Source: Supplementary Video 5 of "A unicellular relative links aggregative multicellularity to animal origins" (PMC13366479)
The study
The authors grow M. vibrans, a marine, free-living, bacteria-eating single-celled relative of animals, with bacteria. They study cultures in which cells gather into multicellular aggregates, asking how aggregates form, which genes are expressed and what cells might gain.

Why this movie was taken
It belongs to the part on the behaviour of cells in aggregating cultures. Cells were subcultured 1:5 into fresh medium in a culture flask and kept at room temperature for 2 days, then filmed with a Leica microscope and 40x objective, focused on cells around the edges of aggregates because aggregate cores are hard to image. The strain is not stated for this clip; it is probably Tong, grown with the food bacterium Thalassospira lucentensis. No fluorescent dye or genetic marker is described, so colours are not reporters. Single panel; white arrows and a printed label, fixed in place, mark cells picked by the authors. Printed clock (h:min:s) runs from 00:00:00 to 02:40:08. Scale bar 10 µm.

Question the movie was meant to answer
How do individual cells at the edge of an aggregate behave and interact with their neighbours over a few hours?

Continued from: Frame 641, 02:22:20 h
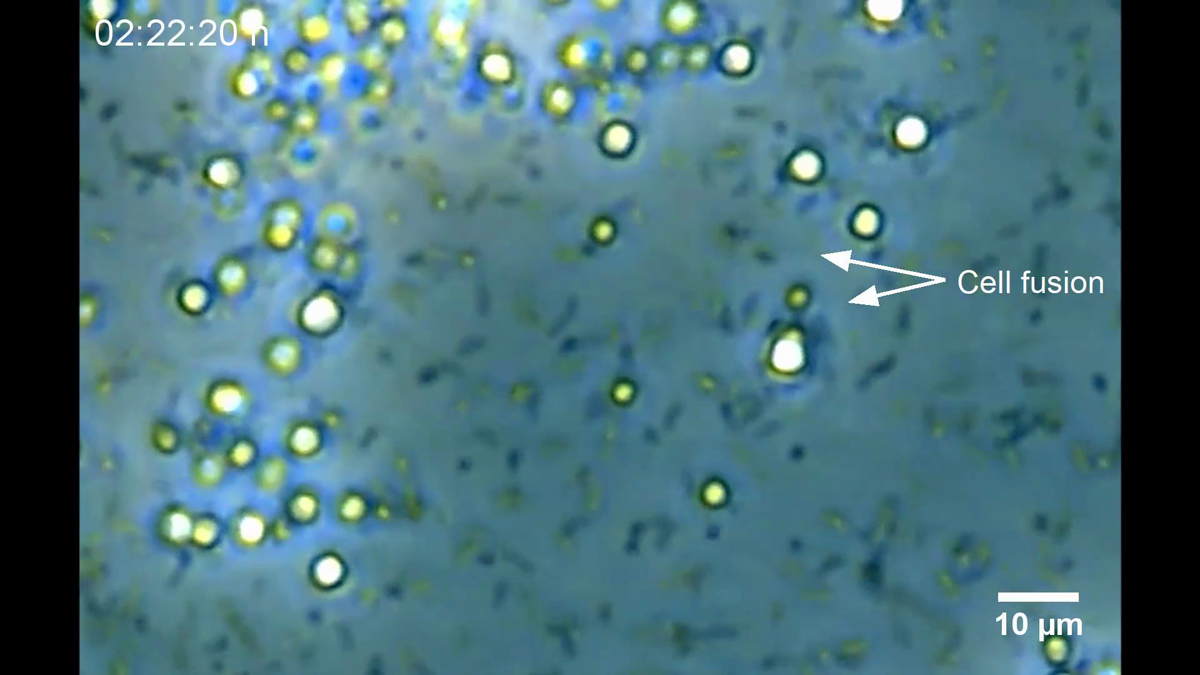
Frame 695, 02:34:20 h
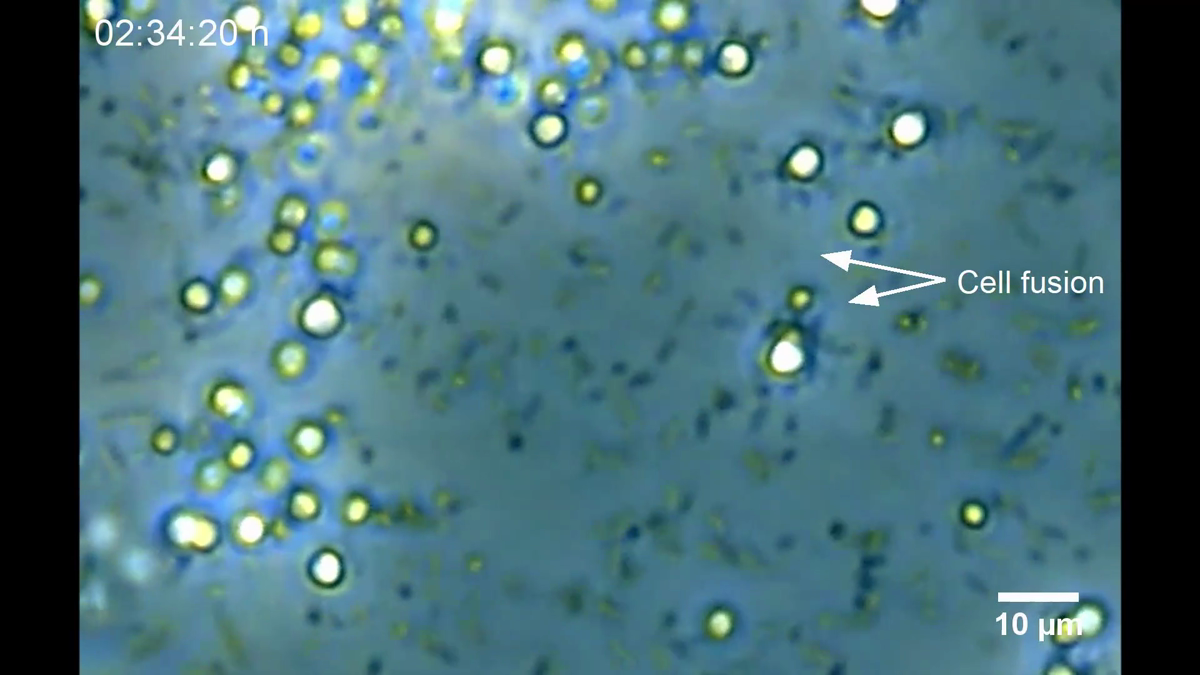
Loose cells are probing both edges of the community, and the fused cell slides along the crowded mass instead of settling where it arrived. Still one uncleft body, it travels about 8 µm in 12 minutes and ends beside another edge cell, leaving the defocused cell it had overlapped; that contact was therefore brief, or only overlap in depth.

The trailing wanderer pauses beneath the mass with a small speck moving around its side, which is gone by about 02:28, so it apparently lost rather than ate it. It then crosses toward the left fringe, peaking near 5 µm/min. The newcomer passes within about 9 µm without contact, travelling about 25 µm toward the mass in uneven bursts. The leader runs outward, then reverses after about 02:32, while a further small cell enters and advances at about 2 µm/min. These divergent, changing paths favour active motility.

In the lower left fringe, a close pair blends into one elongated body, not yet evidence of fusion. The large cell's cap persists.

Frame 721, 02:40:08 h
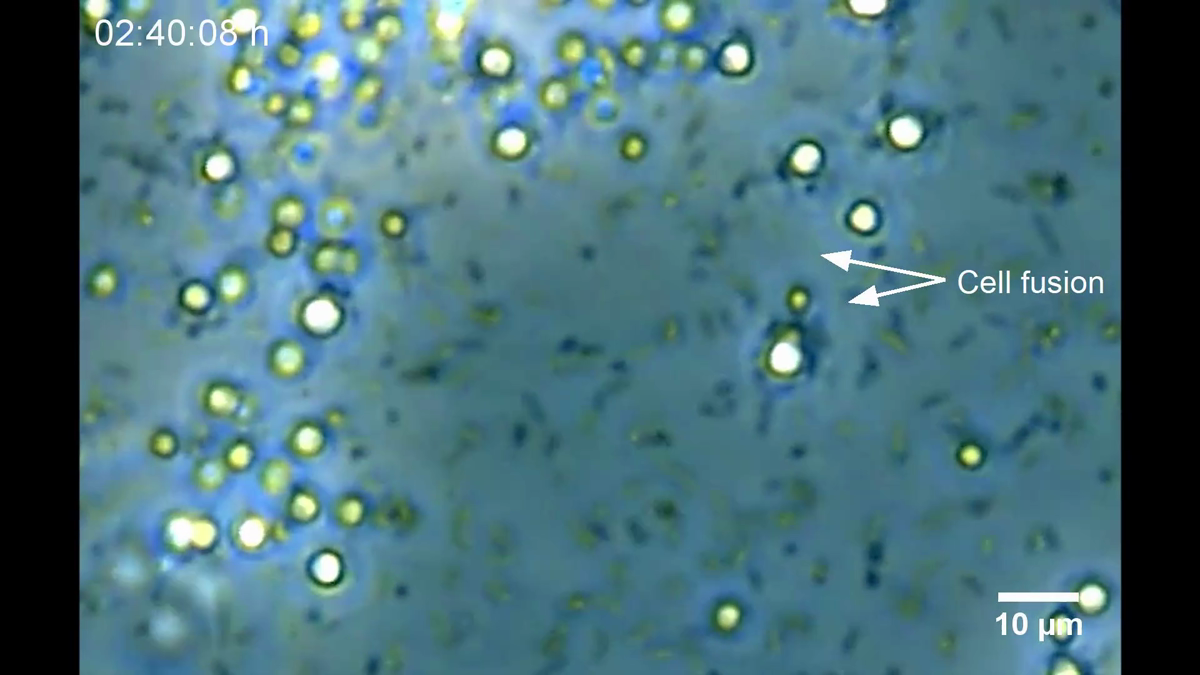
The edge ends as it has run throughout: most contacts are reversible, while one merger lasts. The fused cell, still one uncleft sphere more than 100 minutes after its neck widened, leaves the edge cell it had stopped beside and slides about 5 µm along the crowded mass, so it remains motile. In the lower left fringe, the elongated body resolves into two cells about 3 µm apart, and a blended body higher in the fringe also shows two parts; neither was fusion.

The trailing wanderer comes within about 5 µm of the left fringe by 02:37, then turns along it without visible contact. The newcomer dithers beneath the mass before a burst near 4 µm/min. One outlying cell moves inward about 7 µm while another barely moves, again favouring individual motility over shared flow.

The companion stays separate, and the large cell keeps its cap, so engulfment is never shown. One convincing fusion cannot reveal its frequency, its genetic consequences or any benefit.

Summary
*Ministeria vibrans* cells at this aggregate's edge form a loose, spaced community. Most larger cells hold their places for 2 h 40 min, probably through microvilli too thin to resolve, while small cells leave, wander in stop-and-go bursts of about 1–5 µm/min, and rejoin. One crosses the open gap, stays beside a bacteria-holding fringe cell from about 00:28 to 01:04, then departs and leaves the field by about 01:31. Paths that diverge and reverse favour active motility, although local flow may contribute. Most contacts are reversible: left-fringe pairs blend and separate repeatedly, for example by 01:12, 01:44 and 02:40.

One contact ends differently. The two marked cells approach from about 6 µm (00:00) to 3.8 µm (00:48), joined by a narrow neck. The neck widens, and an even rod (about 00:51) shortens to an ovoid (00:56), then a near-sphere (by 01:03), probably through cortical tension. Each partner is about 3.3 µm across and the product about 4.3 µm, roughly the volume of both. The joined cell stays single for over 100 minutes. It moves off after about 01:43, crosses the gap, reaches the crowded mass around 02:22 and slides along it. Prey uptake is never shown.

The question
The movie answers partly. It shows clearly that edge cells associate dynamically: most stay put, some exchange neighbours, and contacts usually part. It also supports complete merger of two cells: they are separate at 00:00 and 00:42, join between 00:48 and 00:56, and remain one body at 01:16, 01:55 and 02:40. The widening neck, equal partners, conserved volume, rounding and persistence argue against overlap or engulfment; prior separation argues against late division, though earlier kinship is unknown. Without membrane, cytoplasmic or nuclear labels, cytoplasmic mixing and nuclear fate remain unseen. One event at one edge cannot give a frequency, a function or the behaviour of the aggregate core.

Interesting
1. Fusion may be selective. A small companion beside the marked pair stays outside, although it sat against the lower cell. Two similar-sized partners would fit mating, which bacterial cues can induce in the choanoflagellate *Salpingoeca rosetta* (PMC7237790); matching states, kinship or surface molecules could also decide. The exclusion is clear, but its cause is a guess from one case. Mixing differently labelled clones, scoring contacts against fusions and following nuclei would test it.

2. Some large, bright edge cells may be earlier fusion products. The merged cell came to resemble them, but growth before division explains size equally well, so my confidence is low. Nuclear and DNA-content staining, with lineage tracking, could distinguish these.

3. Large cells may hold material without promptly eating it. The large cell below the companion bears a small dim body at 00:00, which blends into its outline from about 00:33 to 00:52, reappears by about 00:54 and stays to 02:40, alternately standing off and capping the cell. I am fairly sure of this reversibility, but not of its identity: trapped bacteria, a small neighbour, or part of the cell turning into view. Fluorescent bacteria, a membrane dye and three-dimensional imaging would tell.

